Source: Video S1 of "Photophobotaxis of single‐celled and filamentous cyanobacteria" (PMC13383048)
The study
The authors survey 18 cyanobacterial species for photophobotaxis, a response to light shone perpendicular to the surface on which the cells or filaments glide. They use the filamentous species Phormidium lacuna to study how changes of light are sensed.

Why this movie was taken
It belongs to the experiments on movement and direction changes of P. lacuna filaments in red light and in darkness. No mutant or inhibitor is mentioned for this movie. Filaments glide on the plastic of a Petri dish. There is one panel: the red/orange area at left is lit by a red LED; the grey area at right is the "dark" zone, made visible to the camera by infrared only. The curved edge is the light-dark border. There is no fluorescent marker. Filming began after red irradiation had already been under way. Time-lapse pictures in this study were usually stored every 1 min; the interval for this file is not stated and no clock is printed. Many file frames are duplicates. Scale bar 0.5 mm.

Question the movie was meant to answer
How do individual filaments move in the red-lit area, in the dark area, and at the border between them?

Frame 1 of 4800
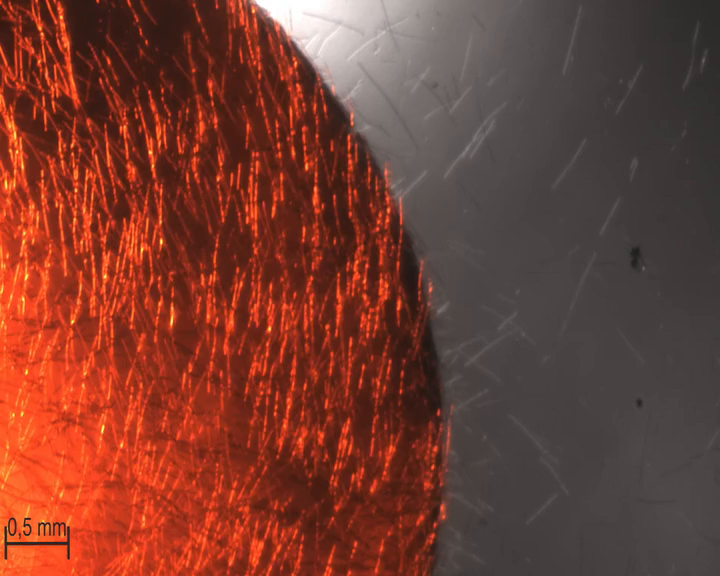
Phormidium lacuna is a filamentous cyanobacterium: each thread is a chain of photosynthetic cells that glides along its long axis over the plastic and can reverse so that the other end leads. Other work on this species links gliding to type IV pili. Because filaments cannot steer sharply, they can stay in light by a simple rule: when light drops, reverse. That step-down response would turn the light-dark border into a one-way trap, since filaments entering from the dark meet a rise in light and continue, while those leaving turn back. The movie can test this by following individual filaments in each zone and across the edge.

The population is already uneven. Filaments, many roughly 0.3–0.6 mm long, crowd the red-lit area right up to its margin, whereas those in the dark are sparse, scattered and variously oriented. This fits accumulation during the irradiation that preceded filming, although the two zones are imaged with different light, so apparent densities are not strictly comparable. Many bright lit filaments lie roughly parallel; this may be real alignment or selective scattering from threads at favourable angles to the lamp. A single frame shows no gliding or reversals, so how the uneven distribution is maintained remains open.

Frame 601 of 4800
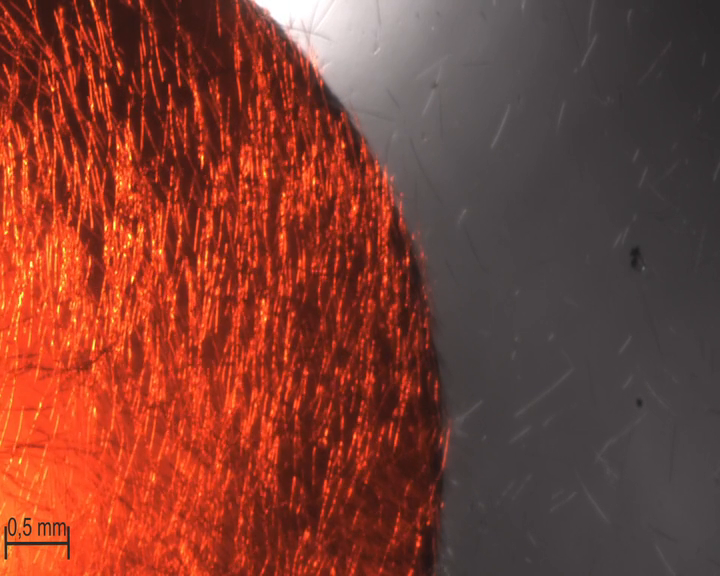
The filaments keep gliding in both zones, and traffic across the border is mostly one-way. At a line about a quarter of a millimetre outside the margin, followed filaments cross toward the light about five times as often as away from it. Entry therefore helps to thin the dark fringe while the lit crowd grows denser, although lit areas out of view, growth or changed scattering could add to the gain. Gliding continues without red light, probably powered by respiration.

The trap leaks, however. One filament about 0.8 mm long emerges completely from the lower-middle margin between frames 297 and 369 and runs on into the dark, so a drop in light does not force every filament back. In the dark, another long filament more than 1 mm from the border glides away from the light, stops and retraces its path, so reversal can also happen with no edge nearby.

Crosswise threads appear as dark silhouettes within the brightest area, supporting the earlier caution that lamp direction exaggerates the apparent alignment.

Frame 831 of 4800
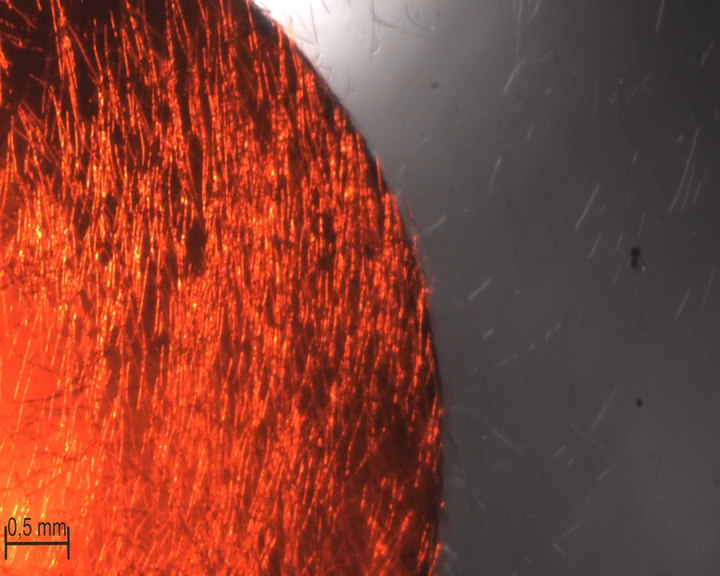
A lit filament now shows the step that makes the border a trap. Near the upper-middle margin its front glides out into the dark from about frame 697, reaches roughly 0.4 mm by 729, then withdraws along the same line and is back inside by about 753. The body does not turn; only the direction of gliding changes. This is what a step-down reversal predicts, with a delay long enough for much of the filament to leave, although a spontaneous reversal could look the same in one case.

Inside, filaments keep gliding and trading places while the interior continues to brighten, so the population has not yet reached a steady state. The margin at its lower end stays thinly covered, and the gain is strongest deeper in the light. Filaments have not parked there, although slower gliding remains possible.

In the dark, filaments keep changing position and remain sparse, with no clear further depletion. Several glide into the light, and few cross the other way, so entry still outweighs escape.

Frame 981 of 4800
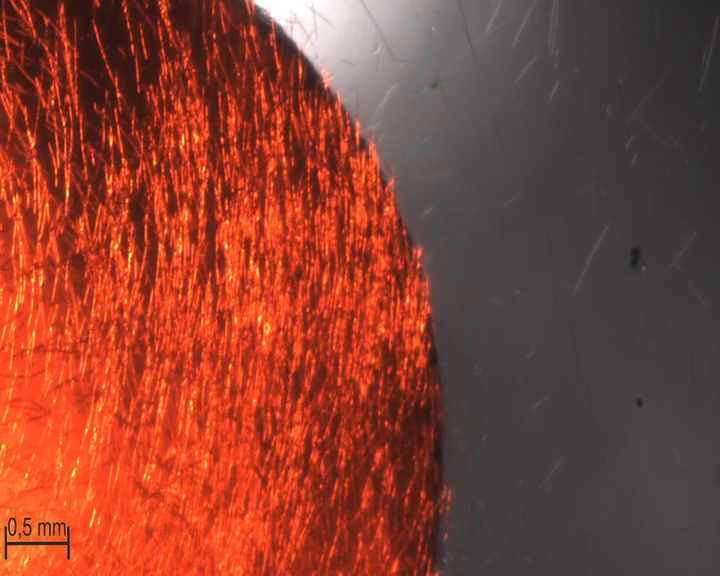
Dark-zone filaments are gliding into the light, and their entries can now be followed. One short filament runs about 2 mm obliquely across the dark and reaches the middle border near frame 865. Another, arriving between 881 and 929, touches the upper-middle margin and shortens steadily until its tail is gone, as expected if the front meets rising light and simply continues. Several filaments enter this way for each one seen moving out.

A filament about 0.7 mm long also comes in from the far dark side and glides about 2 mm without an evident reversal. Sustained runs like this let a filament that cannot steer sharply cover enough ground to meet the border.

Inside, the crowd becomes denser in the middle interior and now also beside the middle border, while the upper lit region thins slightly. Threads gliding along their shared axis could carry this densening toward the margin, and new arrivals would add to it; changed scattering remains possible. The lower dark area now holds fewer threads, consistent with entry or departure from view.

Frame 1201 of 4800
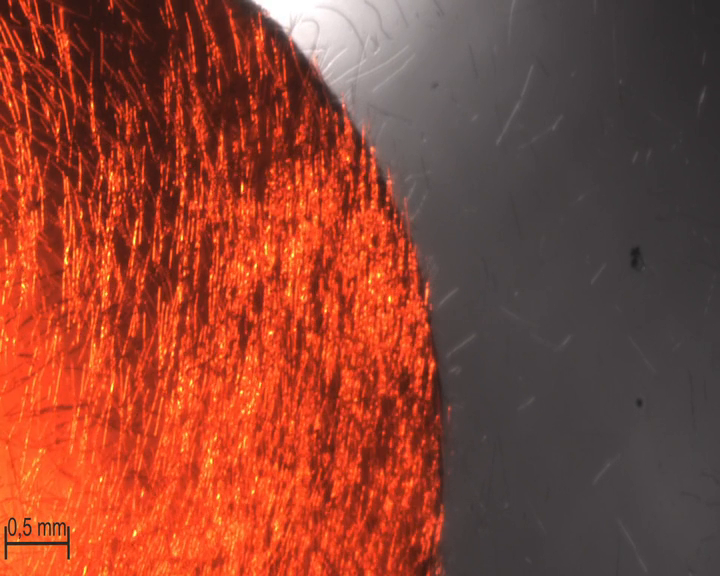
A dark-zone filament delivers itself to the light. The 0.7 mm thread noted earlier continues along a gently curving path, touches the lower-middle border near frame 1073 and slides in, its dark part shortening until it is gone by about 1121; a lit thread then lies along the margin there. A second filament covers more than 2 mm on a similar oblique route and also reaches the border. Entries far outnumber exits in this interval. These runs do not show steering, since each filament simply keeps its course.

The border still leaks. At the upper-middle margin a filament about half a millimetre long emerges completely from about frame 1089 and is nearly 1 mm outside by 1161, so it meets the drop in light without turning back in time.

Inside, the densest crowd spreads into the lower interior and along the middle border while the middle interior passes its fullest state. Several bent threads fan out beyond the upper border; their curvature shows how flexible the cell chains are, but whether each is approaching or leaving is not resolved.

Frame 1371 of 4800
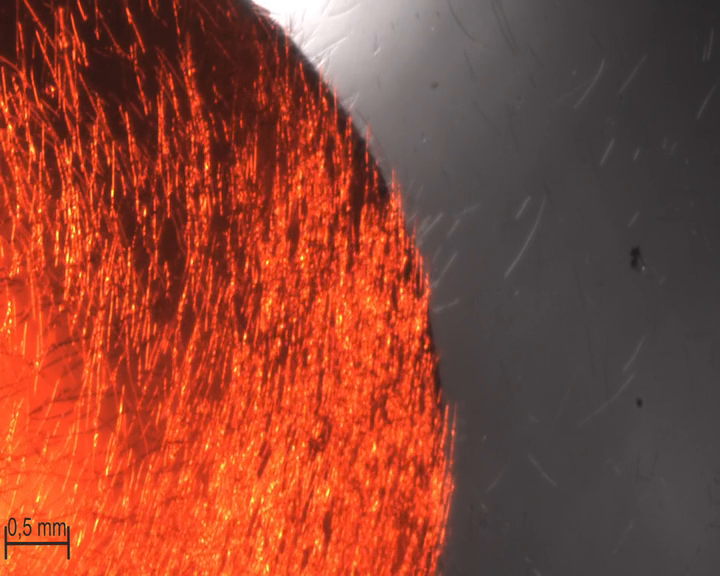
Lit filaments are overshooting the border and returning. Between frames 1305 and 1337 one pushes out near the lower-middle margin and withdraws, and between about 1345 and 1377 others in the group lying against the middle border lengthen outward, then shorten along the same line. At frame 1371 these short slanted threads look like arrivals, but at least some are lit filaments whose fronts have entered darkness and reversed. The return keeps them in the light without any turning of the body.

The dark zone also keeps feeding the border. A filament about 0.6 mm long crosses more than 1 mm of the dark obliquely toward the border with no evident reversal, and others reach the edge.

At the lower margin, the crowd thickens sharply and bright filaments lying along the border bulge past its former outline. They stay bright, so they are probably in light spilling over the edge, where threads running parallel to the border may meet too little of a light drop to reverse. The middle interior thins at the same time, so the dense zone is shifting toward the border; the upper region stays thin.

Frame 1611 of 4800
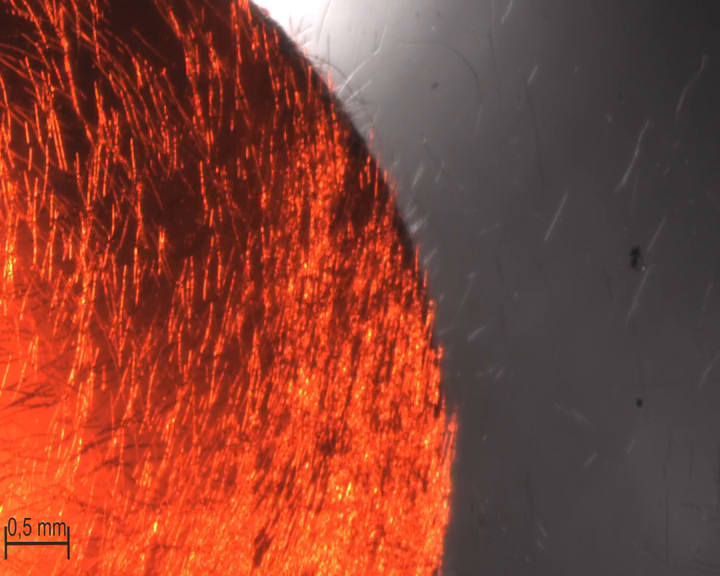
The dense lit crowd has shifted down against the lower border, leaving the interior behind it thin. Threads once packed side by side are separated by wide gaps, with more crossing at different angles, while the lower margin brightens further. The successive filling and emptying of regions looks like a broad zone of crowding that travels toward the edge. Many lengthwise runs could carry it, but collective turning into and out of the scattering angle could add to it.

At the border, entry is now clear: a long dark-zone filament first ran more than 1 mm obliquely, and between frames 1513 and 1561 another long thread glides down to the lower-middle margin. Inward crossings continue with almost no sustained exits. Short lengths near the middle margin push out and draw back, as overshooting filaments do, and similar turnover probably maintains the fringe above.

Far out in the dark, a filament about 0.7 mm long heads away from the light, then near 1593 retraces its path. Reversal therefore also occurs more than 1 mm beyond the edge, either spontaneously or in response to something fainter than the border.

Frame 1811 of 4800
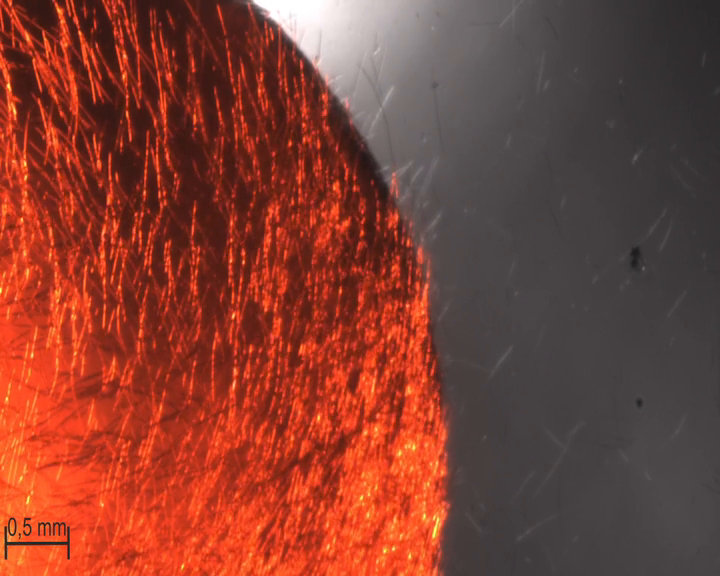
Lit filaments at the upper border are reversing after entering the dark. From about frame 1681 one pushes out until roughly half a millimetre lies beyond the margin near 1713, then draws back along the same line; neighbours do the same over shorter distances. The threads that come and go there are therefore largely overshooting fronts. Retention works through these late returns, while clear net entry from the dark pauses in this interval.

Inside, the brightest and tightest crowding reaches its peak at the lower margin, and the middle border and lower interior loosen behind it. In the upper interior, neighbours glide into old gaps as new ones open. More oblique dark threads now cross the lower crowd, so some of its later dimming could be filaments turning out of the angle that scatters the lamp, not leaving.

At the lower margin, the edge-parallel filaments that bulged past the outline have partly withdrawn, leaving a smaller bulge farther down the border. Lengthwise gliding along the edge would explain this. The dark zone stays sparse and mobile.

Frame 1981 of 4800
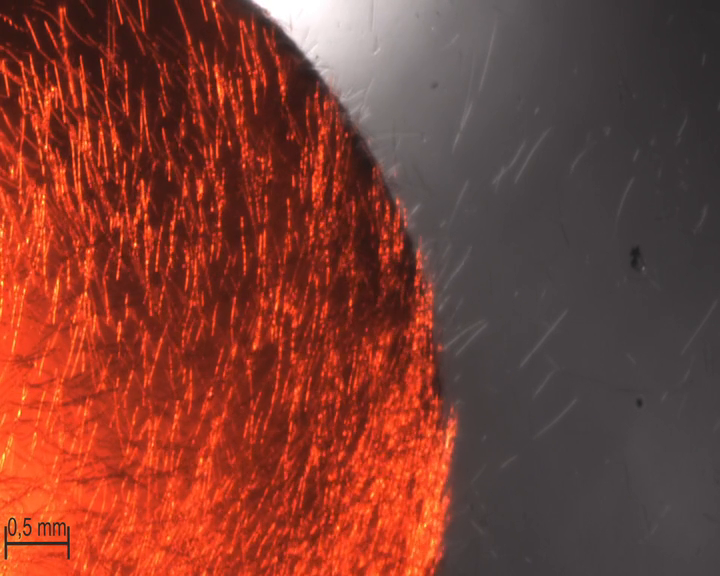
The fringe outside the middle border is fed from both sides. Slanted filaments still glide in from the dark, and inward crossings exceed outward ones, but several threads now just outside the margin are lit filaments pushing out; some of these draw back again. Their position alone therefore does not mark them as arrivals. By the end, one filament about 0.6 mm long, first clear about half a millimetre outside the lower-middle border, is gliding away from the light.

Slanted threads in the dark move toward the border more often than away from it, roughly 70:30. Infrared scattering can choose which slants are visible, but not the direction in which a visible thread glides along its slant. A net inward direction would be expected if most inward runs end in the trap and few filaments come out; direction sensing is not shown.

Inside, the crowd near the middle border opens into a dark patch and the lower crowd begins to dim, so the dense zone at the edge is loosening. Edge-parallel threads again bulge past the lower margin, supporting soft retention where the light probably spills over.

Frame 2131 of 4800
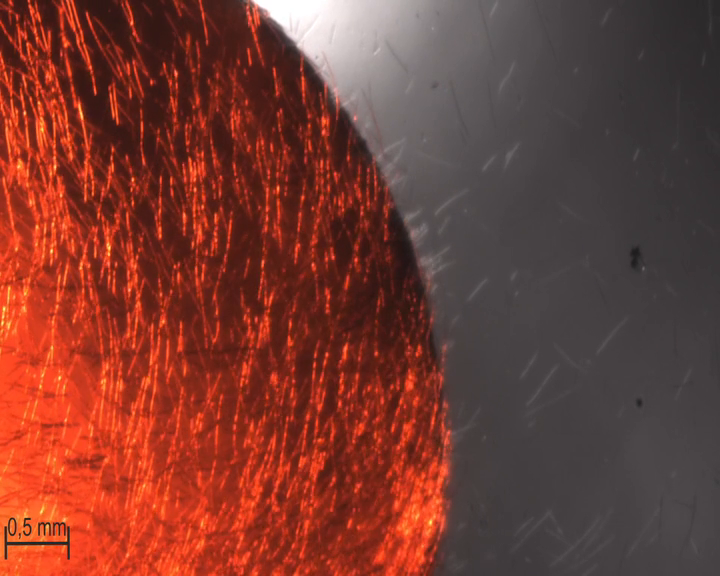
Escapes and overshoots are now prominent, so the dark fringe is not simply a queue of arrivals. The long filament that was heading away continues outward, covering about 1.5 mm in all. Another slips out of the lower-middle margin near frame 2009 and by 2097 has its whole length in the dark. Along the middle border, many short lengths push out and draw back, and the fringe they form has thickened. Sustained crossings in the two directions nearly balance close to the margin, so net entry has paused, although inward runs continue farther out.

Filaments stay scattered across the dark, a small cluster has appeared near its lower part, and several threads cross the prevailing slant, including steep, dark silhouettes opposite the upper border. Which threads shine still depends on how they scatter infrared.

At the lower margin, the edge-parallel bulge held at first, then shrank back, and the middle and lower border crowds are clearly looser. Soft retention at the edge is therefore temporary. In the upper interior, filaments leave a new gap that widens while neighbours regroup, turnover rather than parking.

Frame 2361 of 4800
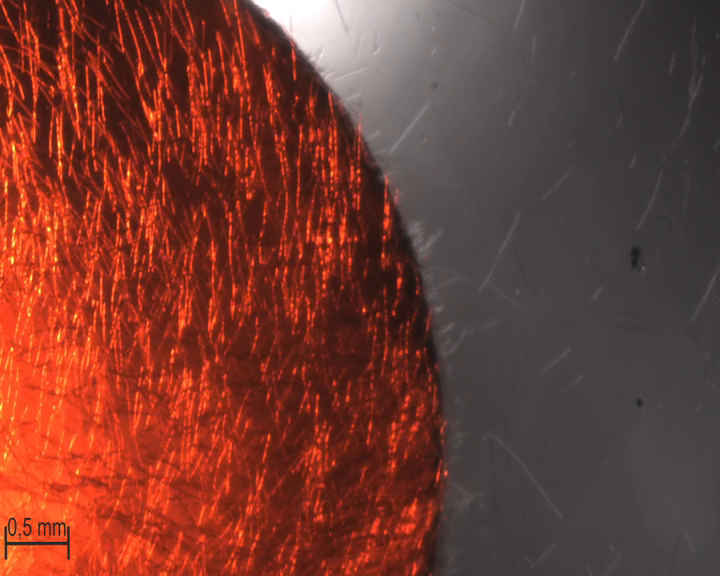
A single filament shows step-down retention in full outline. About half a millimetre long, it glides straight out of the upper-middle border from frame 2297, clears the margin completely by about 2345, stops within a short distance, and near 2353 reverses so that its rear end leads back toward the light. Along the lower-middle border others push out nearly half a millimetre and withdraw between about 2209 and 2281. Reversal can thus come late, after most or all of the cells are in the dark. The related species Oscillatoria lutea also reverses without turning, but shortly after a fraction of its body enters darkness (PMC11499643).

The lit crowd at the lower margin thins and dims while parallel rows fill in just inside the upper border, so a lasting bias toward that lower margin is unlikely. Dark crosswise threads remain in the lower region, so some of its dimming could be orientation. The edge-parallel bulge flattens.

In the dark, the small lower cluster disperses. Longer filaments, some about 0.5 mm, make runs of about 2 mm obliquely toward the border, and inward crossings again clearly exceed outward ones.

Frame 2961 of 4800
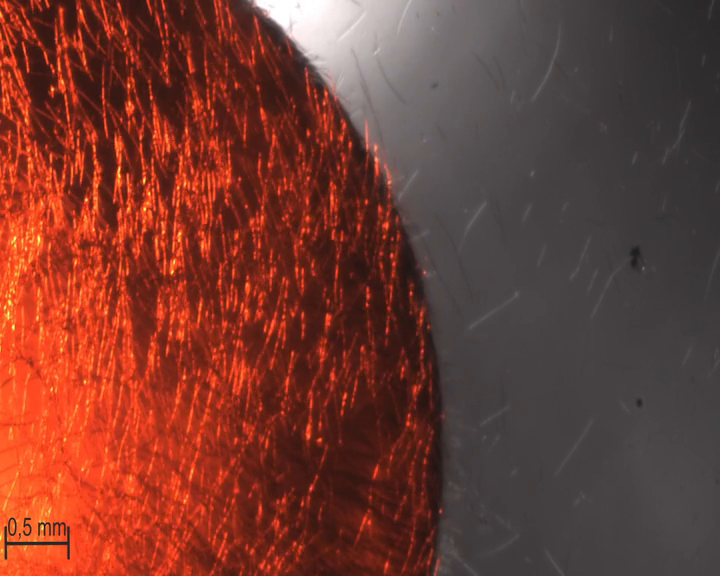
Entry dominates the border again. Inward crossings outnumber outward ones more than tenfold, with one filament running about 2.7 mm from the far dark side to the lower-middle margin. The filament that had cleared the upper-middle border completes its return by about frame 2393, so its escape was only an overshoot. Soon afterward, another filament at the same stretch emerges, leaves the margin completely by 2465 and keeps gliding outward. The same edge therefore turns back some filaments and loses others.

Some outward-gliding filaments also reverse well inside the dark, near 2441 and 2590, and then head back toward the border. Such turning back without a nearby edge could be spontaneous, or a response to weak stray light.

Overshoots become rare after about 2520 and the fringe shrinks to a few tips, probably because few bright filaments now lie just inside the margin. The lower border crowd falls to its thinnest state. Crosswise threads there show as silhouettes, so brightness still undercounts filaments, but they do not obviously multiply enough to replace the lost bright threads. Lengthwise filaments hold the middle and upper-middle interior.

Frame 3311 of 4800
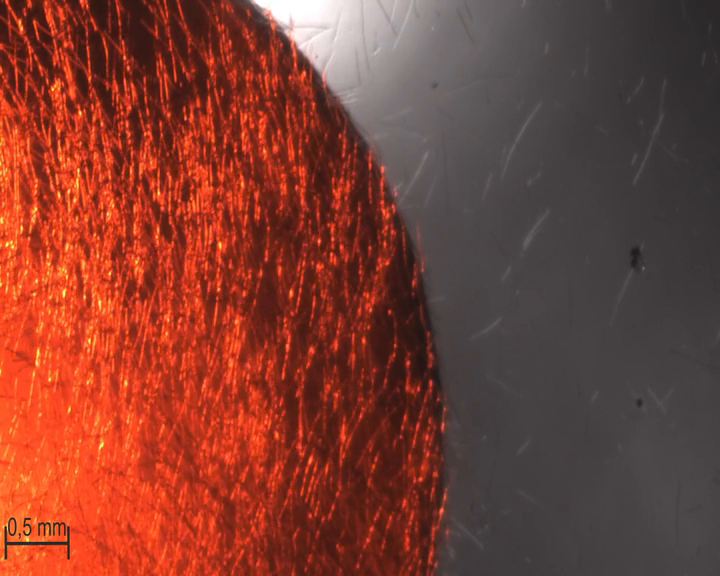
The lit population is filling in, and the dark zone supplies part of the gain. Filaments glide in from the dark far more often than they leave: one slanted thread, for example, reaches the upper-middle border near frame 3225 and shortens into it by about 3249. Overshoots are almost absent, while the strip just inside the margin is still thinly covered. Lengthwise filaments close large gaps in the middle and upper-middle interior and reoccupy part of the lower interior, although new gaps keep opening. Arrivals from lit areas out of view, crosswise threads turning lengthwise, and slight growth could also contribute.

Beyond the upper border, a loose group of threads at mixed angles gathers late in the interval. Earlier there, two long bent threads slide tip first into the margin between about 3081 and 3113, so at least part of this traffic is arrival. The lower dark area becomes sparser. Edge-parallel threads lie at the lower margin with only a slight bulge. Net entry therefore continues with the trap leaking little.

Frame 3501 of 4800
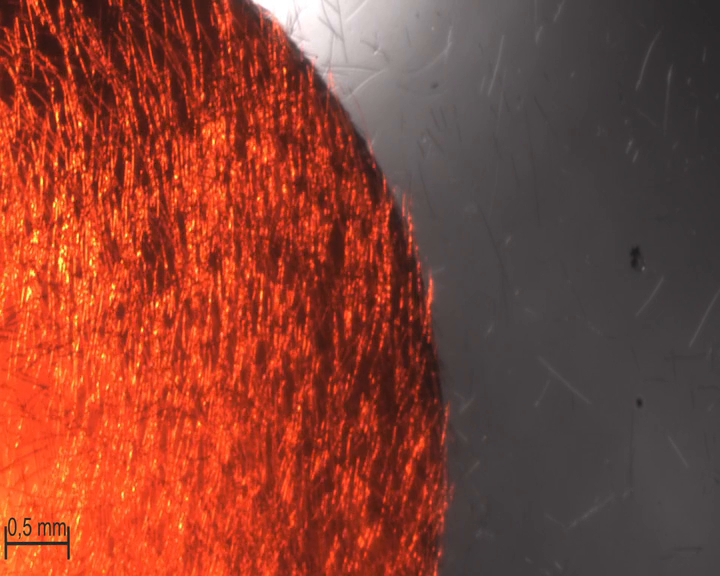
The lit population keeps gaining filaments behind the border, and the dark zone demonstrably supplies some of them. Between about frames 3401 and 3465 two slanted threads glide in side by side, touch the middle margin in turn and shorten into it until only short tails remain, then nothing. Turning into the scattering angle and arrivals through lit areas out of view could add to the brightness.

Slanted dark-zone threads now glide toward the border in the great majority of their steps, whereas silhouettes lying across that slant move both ways about equally. Scattering angle decides which threads are visible, not which way they glide, so the inward travel of slanted threads is real. Sustained runs into a trap that releases few filaments may explain it; it does not by itself show that they sense the light's direction.

Inside, lengthwise threads pack more closely through the middle and lower interior, narrowing the dark patches beside the border. In the upper interior a gap opens and partly refills. The loose group beyond the upper border persists with changing members, including strongly bent threads.

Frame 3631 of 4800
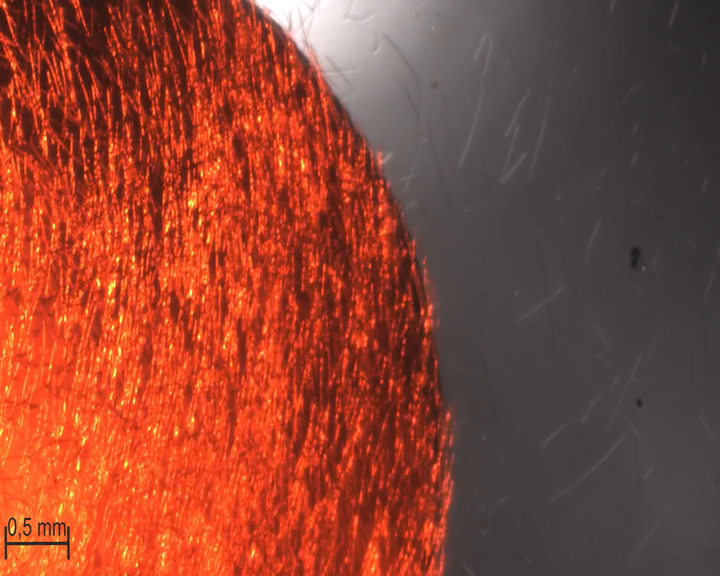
A dark-zone filament again makes a long, sustained run. One long thread at the far dark side glides about 1.5 mm obliquely along a gently curving path toward the lower border. It can be followed continuously with no evident reversal, though it has not reached the light yet. Steady running in the dark, rather than frequent reversals, lets a filament cover enough ground to meet the border by chance. Its course alone does not show that it senses the light.

Opposite the upper-middle border, several more long filaments gather on similar slants and glide inward from farther out. At the lower border one lit filament does the opposite: between frames 3577 and 3601 its front pushes about a third of a millimetre into the dark and quickly draws back. The short excursion shows step-down retention at work, and sustained exits are absent near the margin.

Inside, filaments open wide gaps in the upper interior midway through the interval, then partly refill them. The middle and lower interior keep brightening, so filling continues there rather than levelling off. The loose group beyond the upper border has thinned.

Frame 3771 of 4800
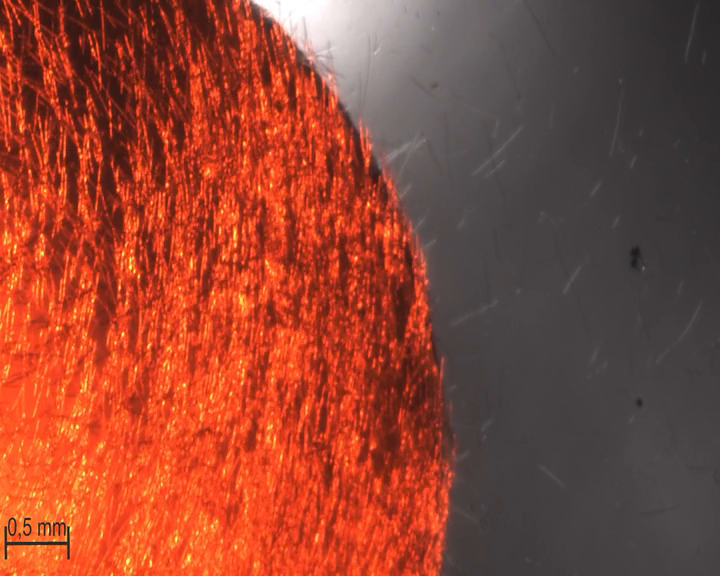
The dark zone delivers a small wave of filaments to the light. The long slanted threads gathered opposite the upper-middle border glide inward along their own axes between frames 3641 and 3721; their fronts touch the middle margin and their dark parts shorten until they are gone. The short lengths seen there are entering tails, not escaping tips. A second slanted group then moves in toward the upper border. The long lower runner also reaches the lower margin with its front near 3697, and its tail keeps advancing until it fades close to the edge, so it most likely entered too. No sustained exit crosses near the margin in this interval.

Their shared inward approach is therefore real, but each filament keeps its own course, so it need not reflect sensing of light direction.

Inside, filaments reopen and lengthen gaps in the upper interior, while the lower interior grows denser and the crowd begins to build toward the middle and lower border. A dark patch persists beside the middle-lower margin, so the edge does not fill evenly.

